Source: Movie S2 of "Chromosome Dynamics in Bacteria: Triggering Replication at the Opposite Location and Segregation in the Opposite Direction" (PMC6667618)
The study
The authors control the level of the replication initiator DnaA in the bacterium Caulobacter crescentus and follow where the replication origin (ori) and the centromere-like parS site lie in the cell, to study how replication and segregation relate to cell polarity.

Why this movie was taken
Strain PM500 has its only dnaA gene under a vanillate-inducible promoter. A Yersinia pestis parS(pMT1) site is inserted about 1 kb from ori, and CFP-ParB(pMT1), made from a xylose promoter, binds it, so each cyan focus marks an ori region; copies lying close together may appear as one focus. Synchronized cells were grown without vanillate for 3 h to deplete DnaA, then given vanillate (250 μM) to restore it. Single panel: phase contrast (cells dark) overlaid with CFP (cyan). About 6 distinct time points; no clock is printed and the interval is not stated for the movie. Scale bar 2 μm.

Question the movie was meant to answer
After DnaA is restored, what happens to the number and position of ori foci in each cell, and does it depend on where the focus lies at the start?

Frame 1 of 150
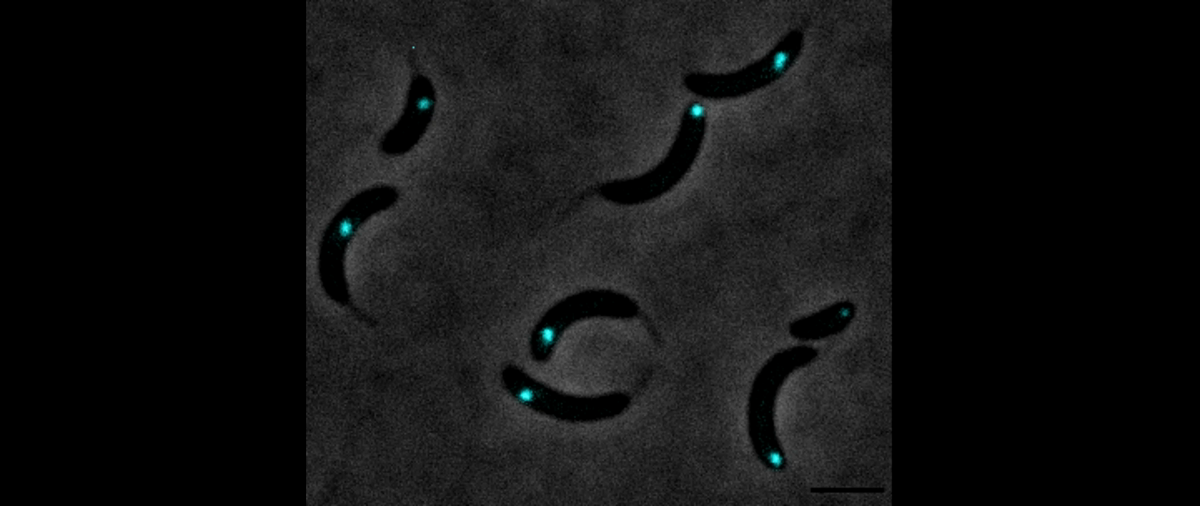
Caulobacter divides asymmetrically, so each cell has a distinct stalked (old) pole and an opposite new pole. In normal newborn cells, ParB bound to parS near ori is held at the old pole by the PopZ matrix. DnaA then opens ori and the origin duplicates; one copy stays, while ParA draws the other to the new pole, coupling replication to polarity. CFP-ParB(pMT1) reports only where the ori-proximal tag lies; it is not the native segregation machinery. Restoring DnaA asks whether an origin that starts elsewhere can still replicate and send a copy to the correct pole.

The cells now look held before initiation: each of the eight has a single resolved focus, consistent with one unreplicated origin, though unseparated sisters would look the same. Most have kept growing into curved cells of roughly 4 μm without visible constriction, as expected when growth continues without replication; two are shorter. Origin position has become heterogeneous. In three cells with a visible stalk, the focus lies at or near the opposite pole, and in another it sits well inside the cell body. Only the short stalked cell clearly keeps it in the stalked half. Other work has shown parS can translocate without replication during DnaA depletion, which probably explains these displaced origins.

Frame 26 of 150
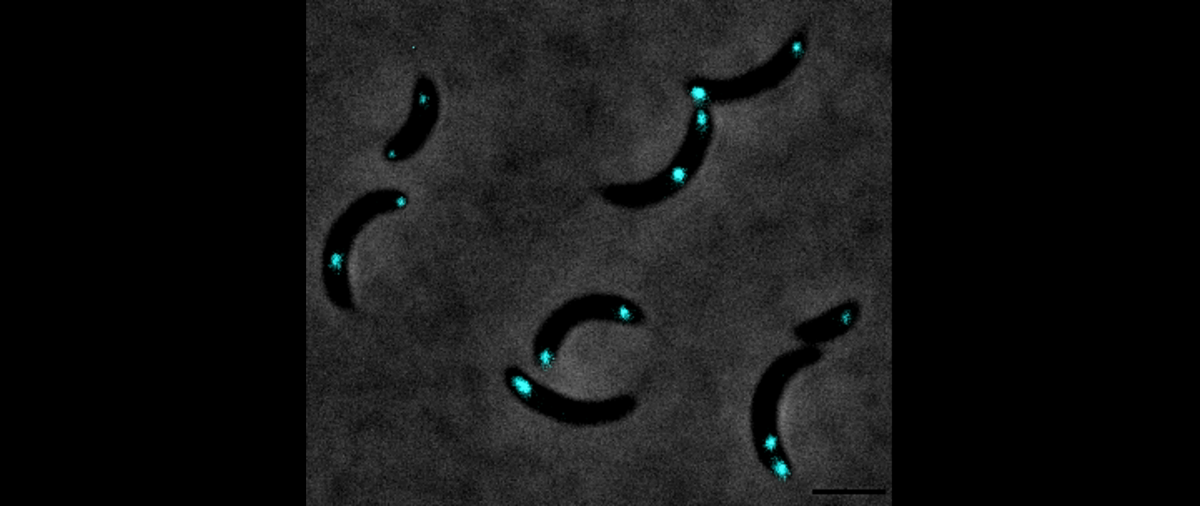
Restored DnaA has probably fired ori in most cells: six of eight now show two foci, and the sister origins are separating toward whichever pole lacks one. The short stalked cell follows the usual route, keeping one copy in its stalked half while the other reaches the new pole. Cells whose origin began near the new pole run it backward: one copy stays there, and its sister lies close to the stalked pole in one cell and only partway there in another. Where ori began inside the body, one copy has reached the new pole and the other lies nearer the stalk, so neither kept the starting position.

Separation is not synchronous. One long cell has two foci still close together, another has one enlarged, elongated focus, perhaps unresolved sisters, and the other short cell keeps a single focus. Initiation therefore does not require a stalked-pole origin. Probably ParA can guide ParB–parS toward either pole, with PopZ capturing it, but neither is imaged.

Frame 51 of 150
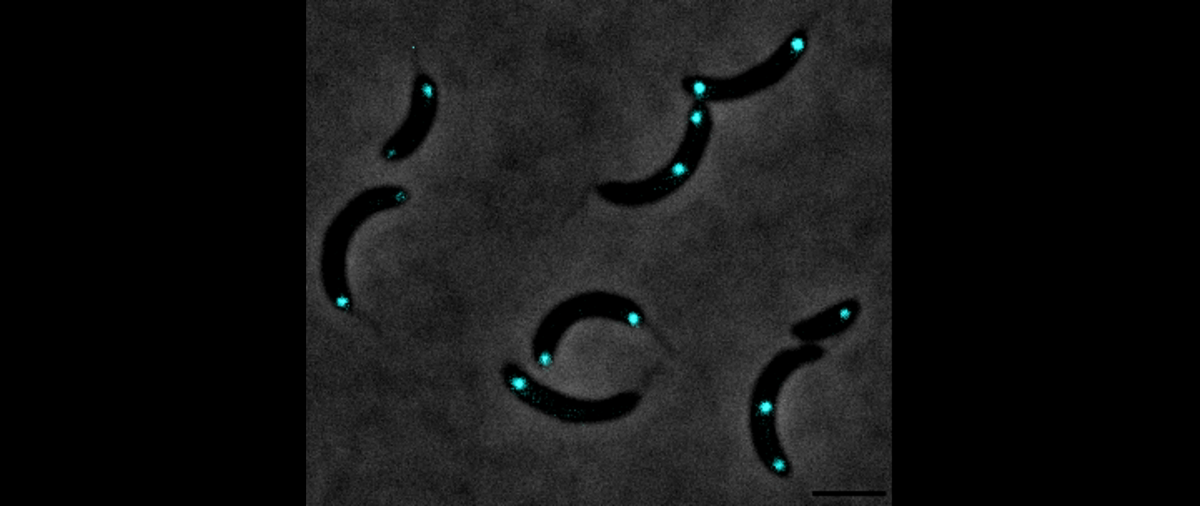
Segregation is now finishing in some cells while few, if any, new origins have fired: still six of eight cells show two foci. The clearest case is the long cell whose origin started inside the body. Its stalk-side copy, still about 1.4 μm from the stalked pole before, has moved roughly 1 μm and docked beside the stalk, so both poles now hold an origin although neither held the original one. In another long cell, the close pair has opened from under 1 μm to about 1.6 μm; one copy stays near its pole while the other moves inward.

Once near the stalked pole, origins settle: in the short stalked cell and in the C-shaped cell, the stalk-side copy has edged closer to the pole, probably through PopZ capture. The long cell whose origin began at the new pole lags: its inner copy has not advanced and remains over 2 μm from the stalk. Transit is therefore uneven; ParA activity may differ between cells.

The enlarged focus noted earlier is now compact and single, weakening the idea of separating sisters there. The other short cell also remains at one focus, perhaps not yet initiated.

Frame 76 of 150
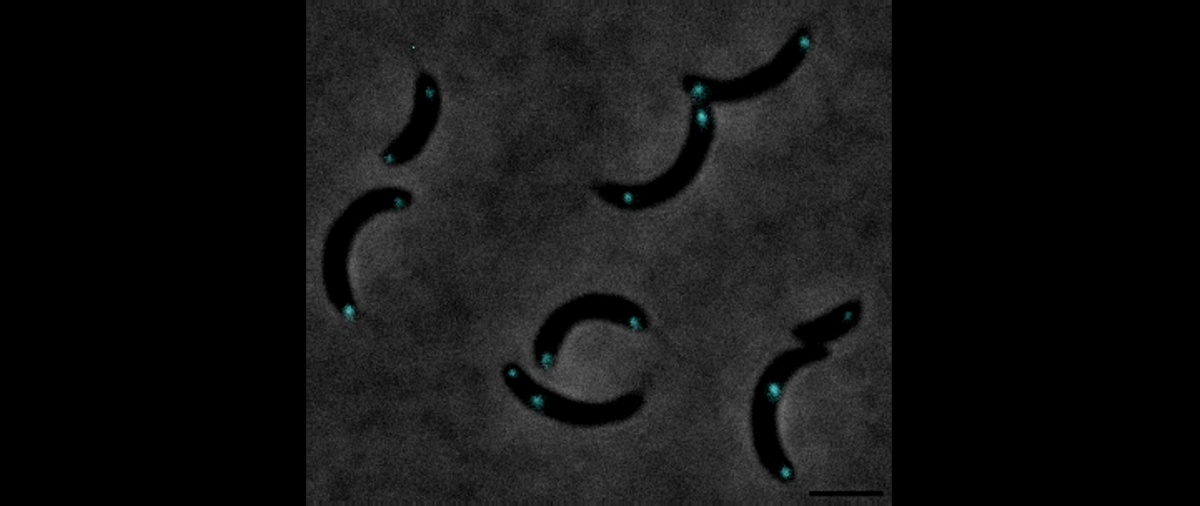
Another origin pair has now resolved, so seven of eight cells show two foci. In the long curved cell that still had one, near the pole opposite its faint stalk, two copies now lie about 1 μm apart: one at that pole, the other moving inward. The earlier enlarged focus may therefore have been unresolved sisters after all, though later initiation fits too.

Transit can speed up after a slow start. In another long cell, the inner copy that was roughly 1.5 μm from its sister has travelled about 1.7 μm toward the stalked end, while the sister held its place. Such one-sided motion suggests one copy is anchored and the other pulled, probably by ParA. In the long cell beside the short one, the gap has grown more modestly, from about 1.6 to 2.2 μm.

Pairs already at opposite ends stay there, consistent with polar capture. The short cell still shows one focus. All foci dim together, so this probably reflects imaging rather than origin loss.

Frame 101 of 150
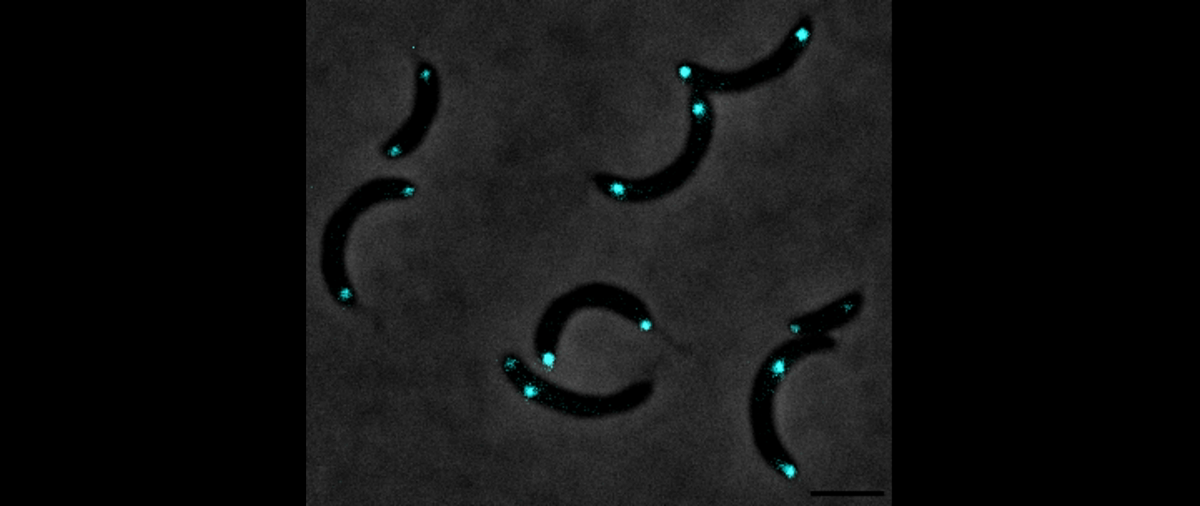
The last holdout has now separated its origins, so all eight cells show two foci. The short cell that kept one focus now has one copy near its original end and a second at the opposite tip, about 1.5 μm away. Initiation was probably just later there, with transit completed between frames; no stalk is visible, so the direction relative to polarity stays unknown.

Elsewhere, origins are finishing the trip into the poles. The C-shaped cell's stalk-side copy now sits at the stalk base, and inner copies in both upper long cells have edged about 0.2 μm closer to their ends, consistent with capture by PopZ. In the long cell beside the short one, the gap has widened from 2.2 to 2.7 μm, leaving that copy still about 1.6 μm short of its pole.

The pair that resolved one step earlier, in the cell beneath the C-shaped one, has stalled about 1 μm apart, so resolution does not guarantee prompt transit; ParA engagement may lag. Brightness recovering in all cells supports an imaging cause for the earlier dimming.

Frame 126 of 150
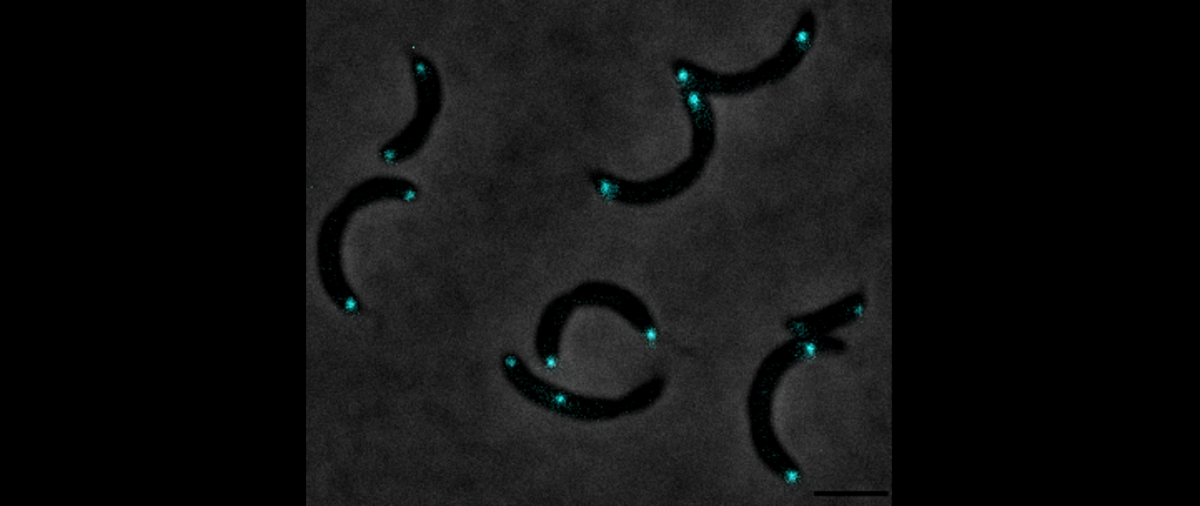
The two unfinished segregations both advance, each driven by one mobile sister while the other stays put. In the cell curving beneath the C-shaped one, the pair that had stalled at 1 μm is now about 1.6 μm apart: one copy remains at the pole opposite the faint stalk, and its sister is heading toward the stalked end but is still nearly 2 μm from the pole it left. The earlier stall was therefore a pause, not failure. In the long cell beside the short one, the inner copy has kept approaching and now lies within about 1 μm of its pole. It has gained ground at every step, so slow steady transit and pause-and-run transit occur side by side. Delayed or intermittent ParA engagement could explain the pause, though ParA is not imaged.

Origins already near opposite poles remain there while cells lengthen: the four that touch no neighbour are roughly 7–11% longer than one step earlier and about a third longer than at the start, so polar copies are probably still anchored. No cell shows a third resolved focus or clear constriction, giving no sign of re-initiation or division. In the short cell, the newer copy at the tip opposite the original end is now the more diffuse one, while the copy at the original end stays compact. Most foci are somewhat dimmer, but not all.

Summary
Caulobacter normally holds ori at the stalked pole until DnaA initiates replication, after which ParA draws one sister to the opposite pole. DnaA depletion left growing cells with one resolved focus each, often far from the stalk (frame 1). No clock is shown, so frame numbers give only order. After DnaA restoration, six of eight cells show two foci at frames 26 and 51, seven at 76, and all eight at 101 and 126. Sister origins separate mostly toward opposite poles, in either direction relative to the stalk. Where ori began inside the body, the travelling copy docks beside the stalk by frame 51; in the long cell that began at the new pole, it comes within about 1 μm of the stalked pole only at frame 76. By frame 126, six cells hold sisters near both ends. In one long cell the travelling copy is still about 1 μm from its pole; in the cell beneath the C-shaped one it is only partway. The four cells that touch no neighbour lengthen by about a third, without visible division.

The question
After DnaA returns, every cell goes from one resolved ori focus to two, wherever the focus began. Starting position sets the route rather than whether separation occurs. The stalked-half starter sends a copy to the new pole. Three new-pole starters send one toward the stalk; two arrive and one remains in transit. From inside the body, sisters reach both poles. Frames 1 and 26 show this best, with 76–126 showing completion. The need for DnaA is supported elsewhere: in the companion movie of this strain without replication, each of six cells keeps a single focus while ori moves, and in another DnaA-depletion strain cells held one focus without DnaA while about 98% showed two an hour after its return [PMC9945499]. The answer is clear for focus number and bidirectional movement, but only partial for any effect of position on timing or success: there are eight cells, some have uncertain polarity, and there is no clock. Foci report separation, not initiation itself.

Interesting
First, the copy that stays behind often moves outward. In the C-shaped cell and its lower neighbour, ori begins roughly 0.6–0.9 μm from the nearby pole, then one copy ends 0.2–0.3 μm from it (frames 1–76). Duplication may coincide with polar recapture. I am fairly sure of the movement, unsure of the cause. Imaging PopZ with native ParB, with and without replication blocked after DnaA restoration, would test this.

Second, transit is uneven. The pair beneath the C-shaped cell stays about 1 μm apart from frame 76 to 101, then reaches 1.6 μm by 126, while in the long cell beside the short one the travelling copy advances at every step. ParA engagement could be intermittent, or sister cohesion could persist. The pause is moderately certain at this sampling. Rapid imaging of ParA and ori, plus altered cohesion, could separate these.

Third, even long cells never show a third resolved focus. Re-initiation control may remain intact, but the movie may be too short or extra sisters unresolved; confidence is low. Longer imaging and replication run-out flow cytometry would tell.

